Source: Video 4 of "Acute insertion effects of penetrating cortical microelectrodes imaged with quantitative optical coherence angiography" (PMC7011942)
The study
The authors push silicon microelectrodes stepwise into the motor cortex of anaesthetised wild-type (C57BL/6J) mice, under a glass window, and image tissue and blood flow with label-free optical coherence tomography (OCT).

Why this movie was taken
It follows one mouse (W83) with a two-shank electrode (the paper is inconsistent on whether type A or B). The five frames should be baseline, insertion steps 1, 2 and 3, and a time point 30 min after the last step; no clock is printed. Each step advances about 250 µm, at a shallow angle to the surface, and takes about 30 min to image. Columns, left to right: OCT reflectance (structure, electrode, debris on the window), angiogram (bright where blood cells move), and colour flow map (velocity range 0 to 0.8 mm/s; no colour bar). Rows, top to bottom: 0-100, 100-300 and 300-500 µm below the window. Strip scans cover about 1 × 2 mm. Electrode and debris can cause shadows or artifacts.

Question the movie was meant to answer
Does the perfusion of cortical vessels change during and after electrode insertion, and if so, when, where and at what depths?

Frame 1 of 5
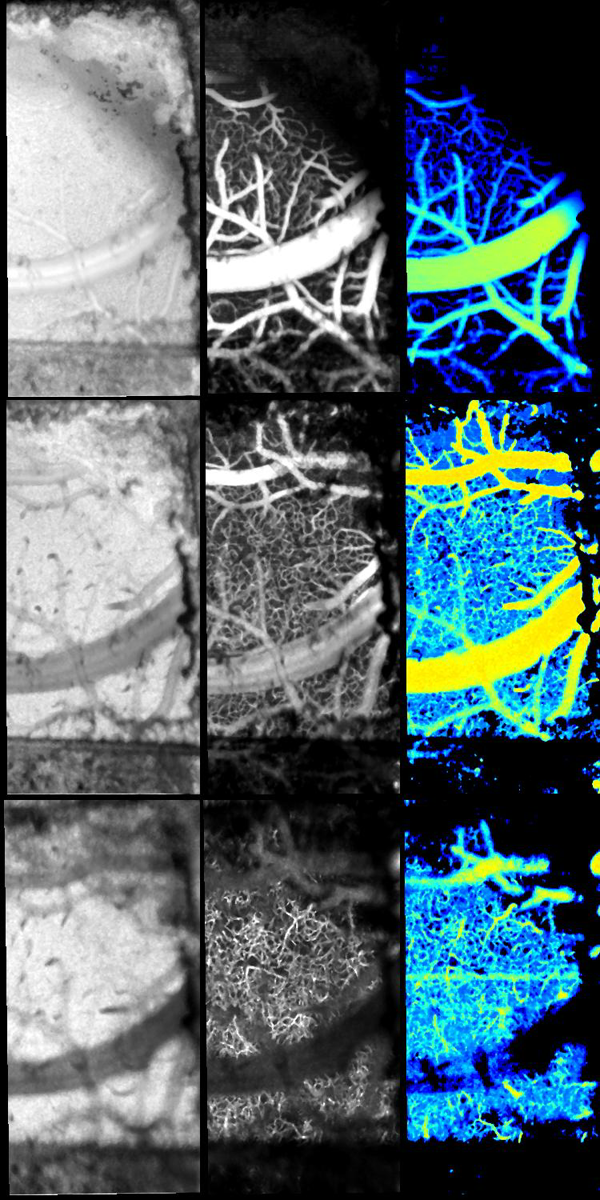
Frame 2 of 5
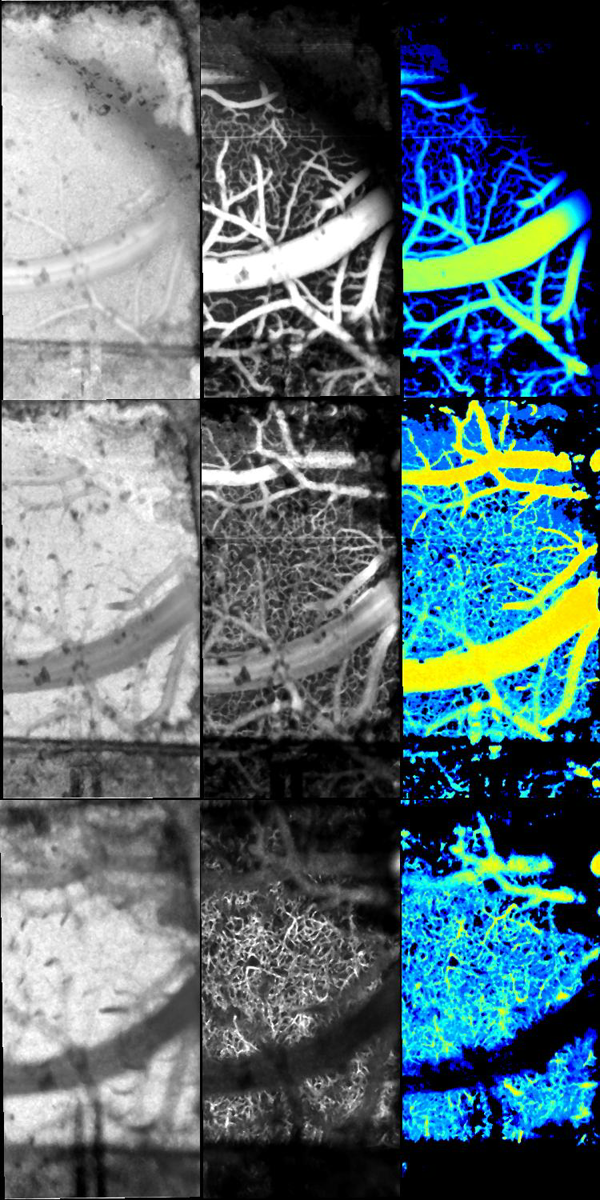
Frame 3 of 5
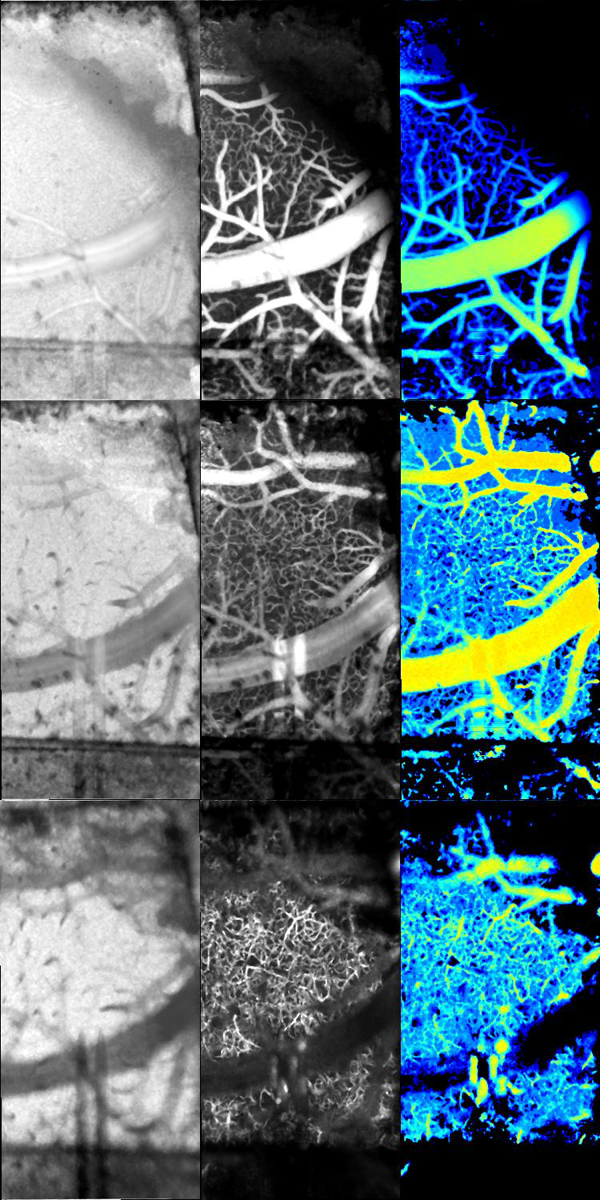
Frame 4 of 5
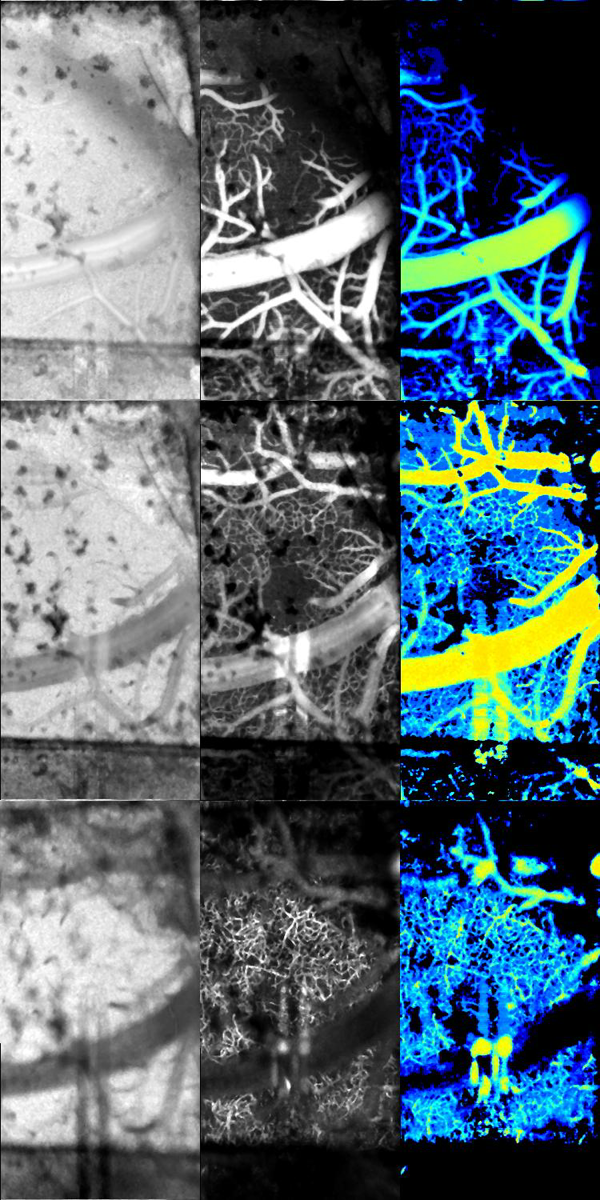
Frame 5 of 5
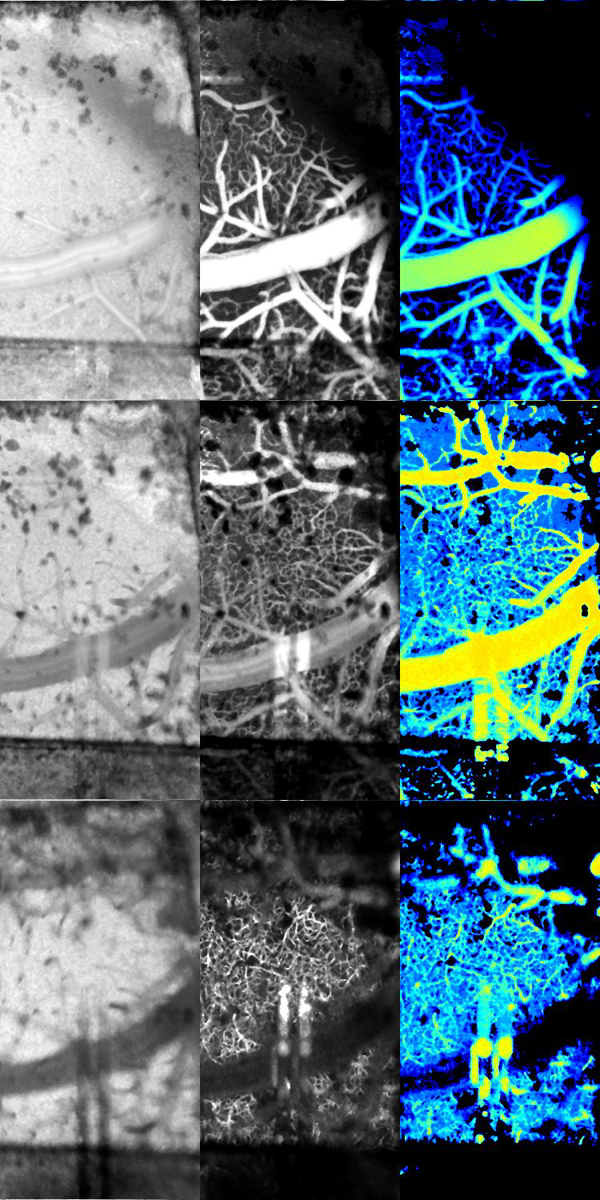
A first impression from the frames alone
The shallow bed stops while the deep bed beneath it mostly flows, and the loss is widest at the surface. Seen: the deficit is larger at 0-100 µm than at 100-300 µm, and most of the 300-500 µm mesh remains below it, apart from gaps along the shanks and at the trunk-side margin. Inference: direct compression by buried tips should be worst near the tips, so a deficit that widens toward the surface fits failure of a shallow arteriole, or pinching of surface tissue between the rising tissue and the glass, better than local crushing. Persistence of signal below also argues against simple shadowing from above.

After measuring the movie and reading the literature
Shallow blood flow stops, deeper flow mostly persists
In one mouse, after the third push of a two-shank electrode, a small patch of cortex lost blood flow near the surface while most deeper capillaries still showed flow, and it was back 30 minutes later; the authors already report this.

What could not be tested comes first: vessel identity, flow direction, cross-sections and the order of scans within a step are not in these files. The cause is therefore inferred, from one event in one mouse.

When the two-shank electrode made its third advance, a patch of cortex beyond the trunk lost its moving-blood signal. The first reader said the loss was largest at the surface and that most deeper mesh survived. The area below half of reference contrast was 46,975, 23,625 and 800 µm² from shallow to deep, against 0 in frame 3. Flow maps, from a separate scan and with one projection type, gave the same order. Against this, maximum width is alike in the two upper slabs (165 and 175 µm), and a regression measure with a poor null put slab 2 slightly above slab 1. The secure statement is that both upper slabs lose much more than the deepest, with the surface larger in area by most measures.

Debris does not explain it: patch reflectance fell about 2% while the angiogram nearly halved, whereas true debris darkened reflectance by about 40%. Flow was back in the last frame.

A surface vessel offers a lead on cause. Of 23 surface segments beyond the trunk, 2 lost their signal and later regained it, and both lie on one branch entering the patch. This suggests a failing surface feeder. It could instead be a consequence of a local squeeze against the glass, which the authors suggest for a larger vessel in another mouse.

The deep comparison is weaker than it looks. Each step comprises four scans of about 7 minutes at two focus depths, with the deepest slab at its own focus, so partial recovery between scans is possible. Its angiogram is a maximum projection, which hides partial loss. The first reader's refutation condition, slabs acquired at different times, is met for slab 3 but not, if Fig. 2d is followed, between slabs 1 and 2. Slab 3 also shows losses beside the shanks.

0 of 5 other movies opened repeat the pattern. The other two-shank mouse loses flow globally, least at the surface.

The source paper reports the event in Fig. 8, its caption and the Results, and its Discussion draws the same depth inference, naming compression of a penetrating arteriole as possible. The finding is real but in print. What remains is the surface-branch count, in one animal at one time point.

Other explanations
1. Pinching of all shallow tissue between raised cortex and glass: about 20%. For: worst at the surface; W82 precedent. Against: 21 of 23 surface segments kept their signal. Not excluded, since small capillaries may collapse first.
2. Direct crushing or microrupture at the tips: about 10% as main cause. For: slab 3 has losses beside the shanks. Against: shallow loss far exceeds deep loss; recovery by the next frame argues against rupture.
3. Timing or projection makes the slab 1-2 versus slab 3 contrast: about 10% as main cause. Four scans of about 7 min per step and a separate focus for slab 3. It should not explain slab 1 versus slab 2, which Fig. 2d places on one focus and whose debris patterns correlate at 0.95.
4. Debris shadow: under 5% (authors' check).
5. Deep signal as projection tails: under 5%. Slab 3 keeps its own fine mesh (correlation with frame 5, 0.81).
6. Venous block or chance dropout of the branch: about 5-10%. One control had a transient dropout in a medium surface vessel.

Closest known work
PMC7011942 (source, opened): same event, same depth comparison, same inference in outline. Left as new: only the per-depth areas and the count of 2 of 23 surface segments lost, both on one branch.
PMC6977401 (opened, passages): optical coherence microscopy of photothrombotic occlusion of a middle cerebral artery branch, with flow by depth; similar readout, but the effect was strongest in the deepest segment and no electrode was used.
PMC5347440 (opened, passages): simulation, capillary red cells move mainly in plane; plausibility only.
PMC12165101 (title and abstract only, not opened): microinfarcts with milder shallow than deep vascular damage; different injury.

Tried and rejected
Regression gain: poor slab-2 null between frames 2 and 3, and it did not rank slab 1 above slab 2. Aggressive debris mask removed parts of the patch; replaced by a milder one. Trunk colour as a sign of trunk compression: no consistent change in frame 4. Debris position between slabs as a clock: the best shift was about -5, -2 px in frame 4 and -4, -2 px in frame 5, so it looks like a fixed offset and gives no timing. Searches for another probe-insertion paper with a depth-resolved transient flow loss found only the source.

